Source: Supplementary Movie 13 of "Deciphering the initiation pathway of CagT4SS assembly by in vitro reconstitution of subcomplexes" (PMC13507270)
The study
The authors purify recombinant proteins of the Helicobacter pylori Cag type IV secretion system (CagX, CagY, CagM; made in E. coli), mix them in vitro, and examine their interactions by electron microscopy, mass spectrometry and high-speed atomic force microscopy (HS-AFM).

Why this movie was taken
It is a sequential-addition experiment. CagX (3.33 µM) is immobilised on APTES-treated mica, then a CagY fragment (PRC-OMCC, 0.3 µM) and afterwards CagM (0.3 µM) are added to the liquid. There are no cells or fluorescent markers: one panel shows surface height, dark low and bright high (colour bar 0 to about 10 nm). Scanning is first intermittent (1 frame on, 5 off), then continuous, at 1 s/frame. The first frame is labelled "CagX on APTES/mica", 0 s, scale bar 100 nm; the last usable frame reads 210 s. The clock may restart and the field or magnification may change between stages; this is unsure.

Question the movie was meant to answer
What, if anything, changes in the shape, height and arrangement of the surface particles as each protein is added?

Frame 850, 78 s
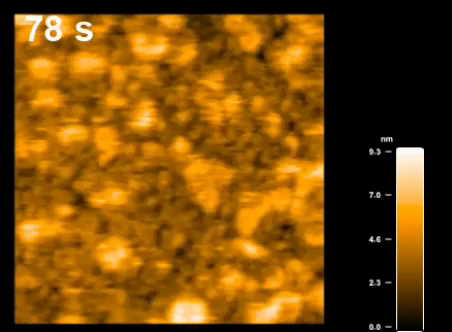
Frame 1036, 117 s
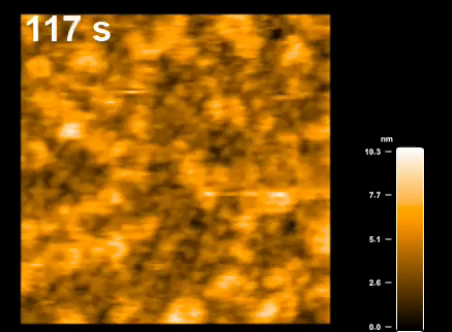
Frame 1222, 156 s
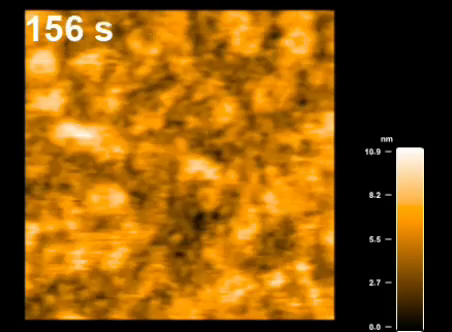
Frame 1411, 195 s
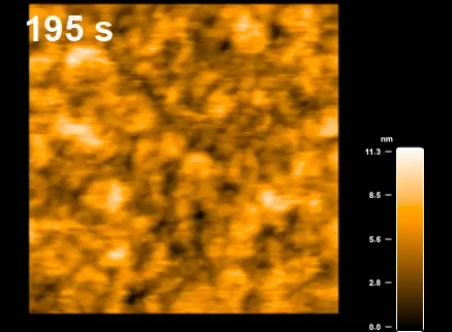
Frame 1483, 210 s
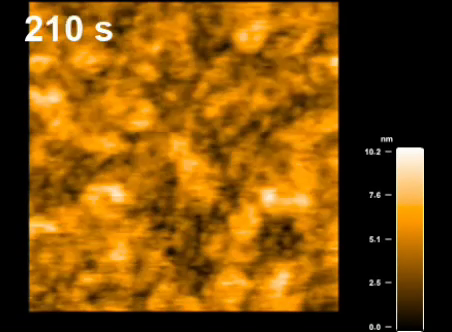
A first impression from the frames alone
A wider, long-lived ring forms on plain carpet after CagM. Seen: a ring about 30-35 nm across (about 23 nm crest to crest) is absent at 84 s, distinct by 91 s, and recurs in the same place for about two minutes despite blurred scans. That is about twice the crest-to-crest width of the original CagX rings. Inference: CagM may build an outer ring round a CagX or CagX-CagY core, a partial version of the outer-membrane cap, or may join subunits from several small rings. Composition is not visible.

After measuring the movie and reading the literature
CagM-stage ring appears around a small existing ring
One ring, about 24 nm across its crest, appears whole within about one scan after CagM was added, roughly centred on a small faint ring already there, and stays for about two minutes; the paper shows this ring and calls such structures double rings.

First, what could not be tested: the ring's composition. Nothing is labelled, there is no buffer-only injection and no mutant run of this sequence. All claims below concern one ring.

The reader saw a wide ring appear on bare carpet after CagM was added. The ring is real. A simple profile test fails in all 12 scans just before and passes in 121 of 122 scans from frame 901 (about 88-89 s) to the end, about two minutes. Of 3,534 positions tested, only one away from this ring persisted in 90% of scans. Its crest is 23-25 nm across in six of six time blocks.

The carpet was not bare. A faint ring 12-14 nm across, in the size class of the CagX rings, lay nearly concentric with the later one. It passes a small-ring test in 43 of 66 earlier scans, against a 4.6% field average. It weakened before the event, from 12 of 16 scans to 4 of 12, which may be blurring by arriving protein or loss of the ring; I cannot tell which.

The best explanation, inferred, is the reader's first: a CagM outer ring round a CagX or CagX-CagY core. The crest radius is close to that of the authors' averaged CagM-CagX particle, which has one outer crest and an inner shoulder. Wide rings also develop around small ones in 2 of 5 other movies opened. Three results pull the other way. No inner crest remains, although it does in Movie 6. Only 3 of 5 late wide-ring candidates here, this one included, had a good precursor. And the precursor weakened beforehand. A free CagM ring that happened to land there is therefore not excluded. The reader's second idea, merging of several small rings, has no support. CagY's presence cannot be seen, because the paper finds equal diameters with and without it.

The paper already has this. Supplementary Fig. 24a is made from this movie; its 89 s panel shows this very ring, under a legend reporting double-ring formation. The legend of Fig. 5a already reports CagM arriving as an intact outer ring. Earlier cryo-EM papers give the inner-ring and cap architecture. Main figures were not available to view.

What is left as new is one ring's faint precursor and its stay. A mild tension remains: pre-mixed CagX-CagY on this surface makes no double rings. Fixing CagX first may keep the right face up, or this core may be CagX alone; both are untested. Low interest.

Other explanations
(1) A CagM-only ring landing from solution without engaging the core: about 13%. FOR: it appears whole within a scan; CagM alone makes rings of about 33 nm by EM; no inner crest afterwards; 2 of 5 other candidates lack a precursor. AGAINST: a roughly concentric small ring beforehand, and it stays put in 121 of 122 scans. (2) Several small rings merging: about 2%. AGAINST: one concentric precursor and no stepwise fusion in the frames viewed. (3) Accidental circle of grains, or tip or scaling artefact: about 5%. FOR: neighbouring features changed in the same scan, so tip-delivered material is possible. AGAINST: 121 of 122 scans and 6 of 6 blocks agree, and of 3,534 positions tested only one away from the ring persisted to 90%; autoscaling cannot create a local ring.

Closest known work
Nearest: PMC13507270 (opened, the source). Same experiment, same ring pictured, same explanation; left as new is only this ring's faint precursor and its 120 s stay. PMC7511236 (opened at passages): static cryo-EM of the native core, about 40 nm wide, all five proteins. PMC11024343 (opened at passages): without CagM or CagT the CagX-CagY periplasmic ring remains but the outer cap is disorganised; same inner-ring independence, from cells and static. PMC13417560 (abstract only): CagX domains in assembly.

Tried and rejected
Rim periodicity: modes 1-2 dominate, no 7-fold peak. Blind wide-ring detection in block averages: too noisy for counting. Precursor test at other late wide-ring candidates: 2 of 4 positive, so no general claim. Tracing the precursor back into the CagY stage: registration correlation 0.79, image too noisy. First panel-edge finder crashed and first height map used the wrong bar position; both redone. Movie 6 radial fit found an inner crest that stays, unlike here.

